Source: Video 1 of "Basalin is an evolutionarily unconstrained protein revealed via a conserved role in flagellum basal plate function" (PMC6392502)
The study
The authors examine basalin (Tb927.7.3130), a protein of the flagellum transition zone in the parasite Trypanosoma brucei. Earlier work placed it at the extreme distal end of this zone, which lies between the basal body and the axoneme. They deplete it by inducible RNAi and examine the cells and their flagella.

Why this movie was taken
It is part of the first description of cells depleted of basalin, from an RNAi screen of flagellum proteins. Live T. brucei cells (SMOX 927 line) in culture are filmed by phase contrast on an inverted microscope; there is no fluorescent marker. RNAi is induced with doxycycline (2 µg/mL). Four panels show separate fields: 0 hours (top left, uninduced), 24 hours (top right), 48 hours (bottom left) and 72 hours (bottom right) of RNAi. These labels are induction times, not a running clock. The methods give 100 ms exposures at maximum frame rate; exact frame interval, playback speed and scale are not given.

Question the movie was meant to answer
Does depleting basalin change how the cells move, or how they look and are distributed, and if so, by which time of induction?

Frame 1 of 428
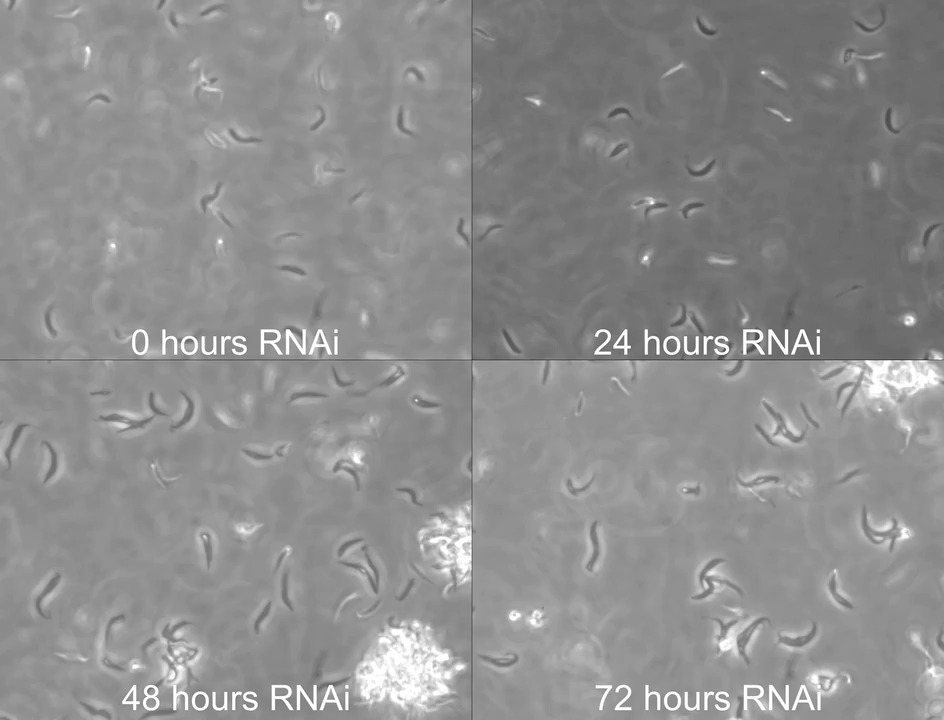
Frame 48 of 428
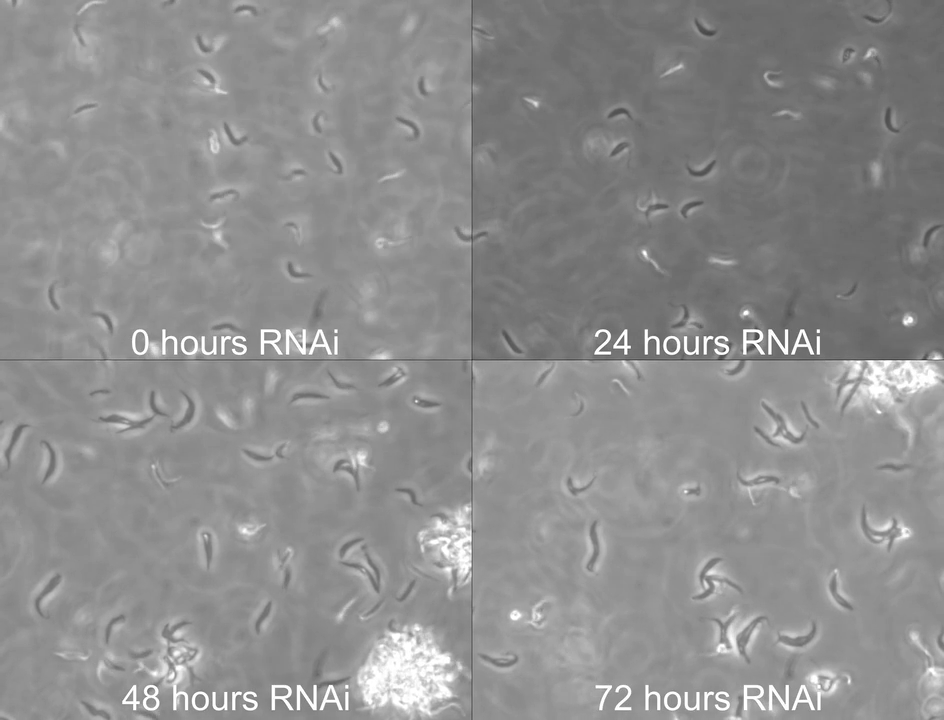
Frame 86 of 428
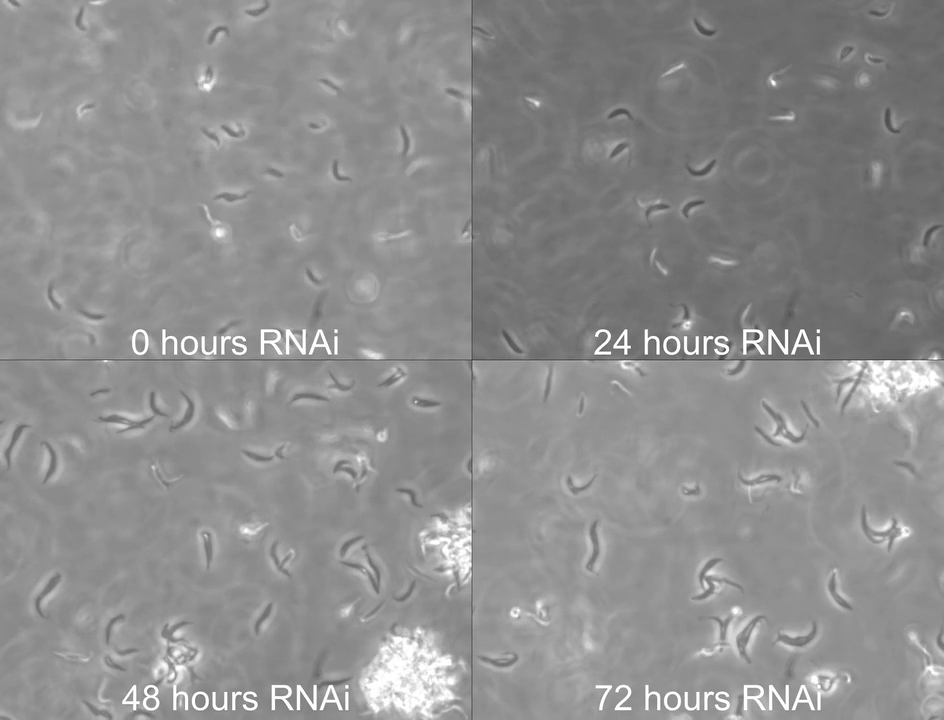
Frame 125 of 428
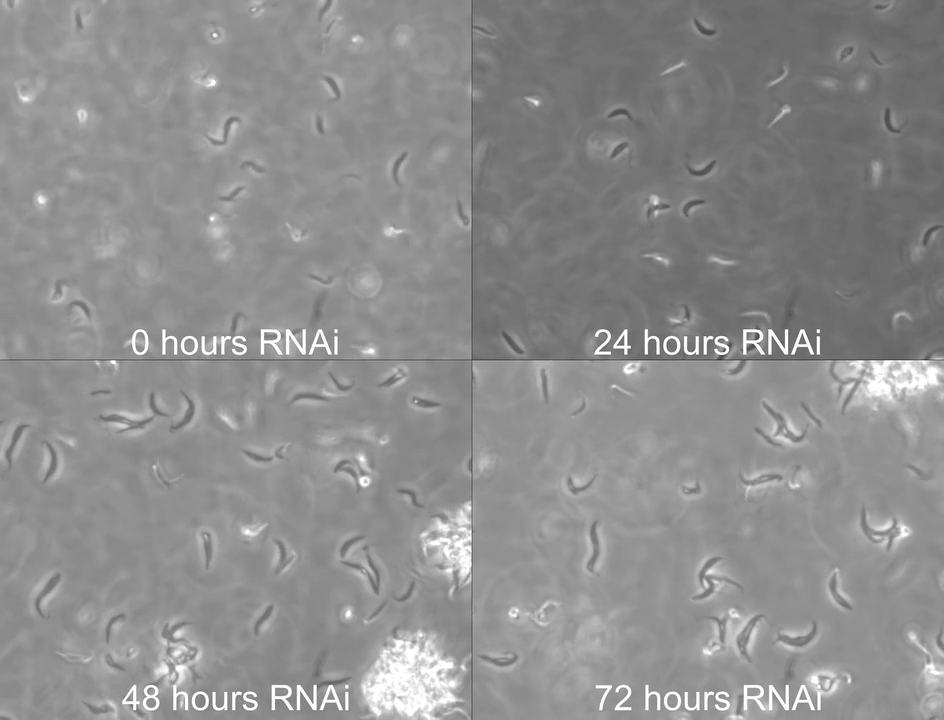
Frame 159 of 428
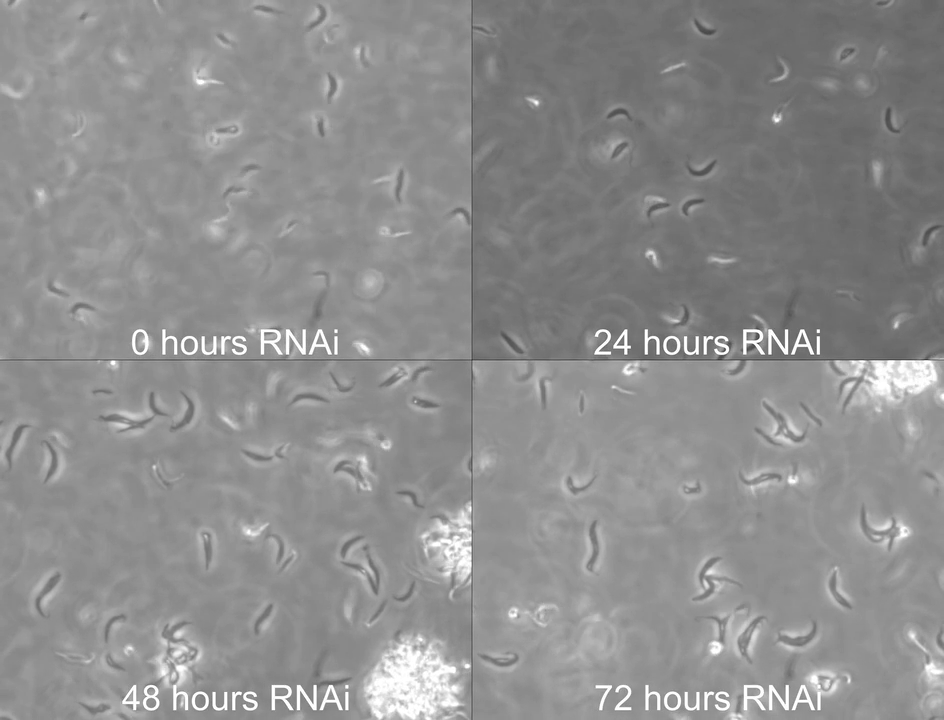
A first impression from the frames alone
Late swimmers are hard to explain by inherited old flagella alone. Seen: at 48 and 72 h a few cells still bend and travel while close neighbours do not move. Established: T. brucei keeps its old flagellum and builds a new one each cycle, so pre-induction flagella are diluted about twofold per division, and a normal cycle is well under 24 h. Inference: if division continued, almost no 72 h cell should carry a pre-induction flagellum. The swimmers may be RNAi escapees, members of a stalled lineage that stopped diluting old flagella, or cells whose basalin-poor axoneme still works. This qualifies the old-flagellum explanation in the notes.

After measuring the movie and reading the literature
Late swimmers may carry leftover basalin: untested
Three parasites were seen clearly swimming two to three days after basalin was switched off; the paper's own counts show that about one cell in eight still has basalin at three days, which could account for such swimmers, but no swimmer was tested for basalin.

No swimmer in this unmarked movie can be assigned a flagellum age or basalin level (0 of 3), so the cause of late swimming is untested.

What is seen: three cells clearly travel, two at 48 h and one at 72 h, in one field each. The 72 h cell below the aggregate bends and moves 91 px before leaving near frame 185 while its neighbours stay fixed. One 48 h cell crawls about 104 px (an earlier figure of 79 px was a tracking error). Drift is at most 2 px and frames do not recur. Most objects are still: 25 of 36 at 48 h, 18 of 23 at 72 h.

The first reader held that inherited flagella should be almost gone by 72 h. For flagella finished before doxycycline this is right: digitised growth is about 5.8 doublings, leaving about 1.7%. But RNAi removes mRNA first, and every counted cell is still basalin-positive at 24 h. Dilution from 24 h leaves about 9% at 72 h; from the measured 39% at 48 h, about 15% (12-19% with reading error). The paper counts about 12.5%. Delayed protein loss plus dilution can therefore account for a residual basalin-positive minority (inference), though not proven to be the swimmers.

Three results go against a simple version. About 20% of dividing cells at 72 h have basalin on both flagella, and 40% on at least one (n not given); this points to continued supply, by escape or incomplete knockdown. The moving share does not detectably fall between 48 and 72 h, and at 48 h it is below 39%, though fields are single and biased. At 24 h, 9 of 11 in-focus objects are already still while all counted cells are basalin-positive, so signal does not map simply to motility; the counted tagged line may not be the filmed one.

A working basalin-poor axoneme also survives: at 48 h some basalin-negative new flagella hold partial PF16 and a third of sections keep a reduced basal plate. The Leishmania knockout shows no travel streak, but about 90% of its cells lack a protruding flagellum, so it tests this weakly.

Hydin RNAi in the same organism already showed a mostly, not wholly, non-locomoting population at 72 h and gave retained old flagella as the reason for unaffected profiles. The source plots the residual basalin-positive cells without discussing swimmers. Verdict: observation confirmed for three cells; interpretation partly supported, because its start point is mis-timed but its escape and basalin-poor alternatives remain open. Low interest.

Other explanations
1. RNAi escape or incomplete knockdown as the main source, about 30% (included above). For: about 20% POS/POS dividing cells at 72 h, twice the 48 h value. Against: total positive cells still fall 39 to 12.5%. Needed and not available: clone or single-cell silencing data.
2. Basalin-negative but working axoneme, about 22%. For: 45% of basalin-negative new flagella in 2k2n cells (N=62) carried some PF16; about 20% of sections 9+1 and 33% with a reduced basal plate at 48 h (N=19); motility does not track basalin signal at 24 h. Against: motility of these cells never scored; no travel streak in the Leishmania knockout, a weak test because about 90% of those cells have no protruding flagellum.
3. Stalled lineage keeping an old flagellum, about 5%, overlapping inheritance. For: slower growth, about 40% 'other' karyotypes at 72 h. Against: the three travellers look like slender single bodies; DNA content untested.
4. Passive motion, under 3% for the two tracked travellers. Against: bending and fixed neighbours, drift at most 2 px. Not excluded for non-travelling jittering objects.

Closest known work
Nearest: PMC2048497 (passages read), Hydin RNAi in procyclic T. brucei. Same: at 72 h (n=61 tracked) most, not all, cells completely failed to locomote; 37% of two-flagellum profiles at 48 h had an affected new and unaffected old flagellum; states that some flagella are old ones built before induction because RNAi targets RNA, not protein. Differs: another gene; individual swimmers not aged. Left as new here: only a rough dilution estimate for basalin and three unassigned swimmers.
PMC4518620 (read): IFT RNAi; 25% of cells keep a flagellum, with the old flagellum assembled before RNAi remaining in place. About flagellum presence, not motility.
PMC1857822 (passages read): PF16/PF20 RNAi, severe motility loss and division defects; late swimmers not addressed in what I read.
PMC6002391 (opening seen in search only): LC1 RNAi with residual wild-type expression.
PMC6392502: source, read in part.

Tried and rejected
First automatic track of the 48 h cell (jumped to another object; replaced). Moving-blob count as a motile fraction (fires on jitter). Body-persistence test in Leishmania (fails its positive control). Body width as a marker of affected cells: static and non-static medians alike (5.2 vs 5.1 px at 72 h); area differs (174 vs 104 px) but includes merged groups and fragments. Passive drift. Looped frames. Fall in moving share from 48 to 72 h: not seen, and underpowered. Literature searches for RNAi escape and later basalin work found nothing closer.

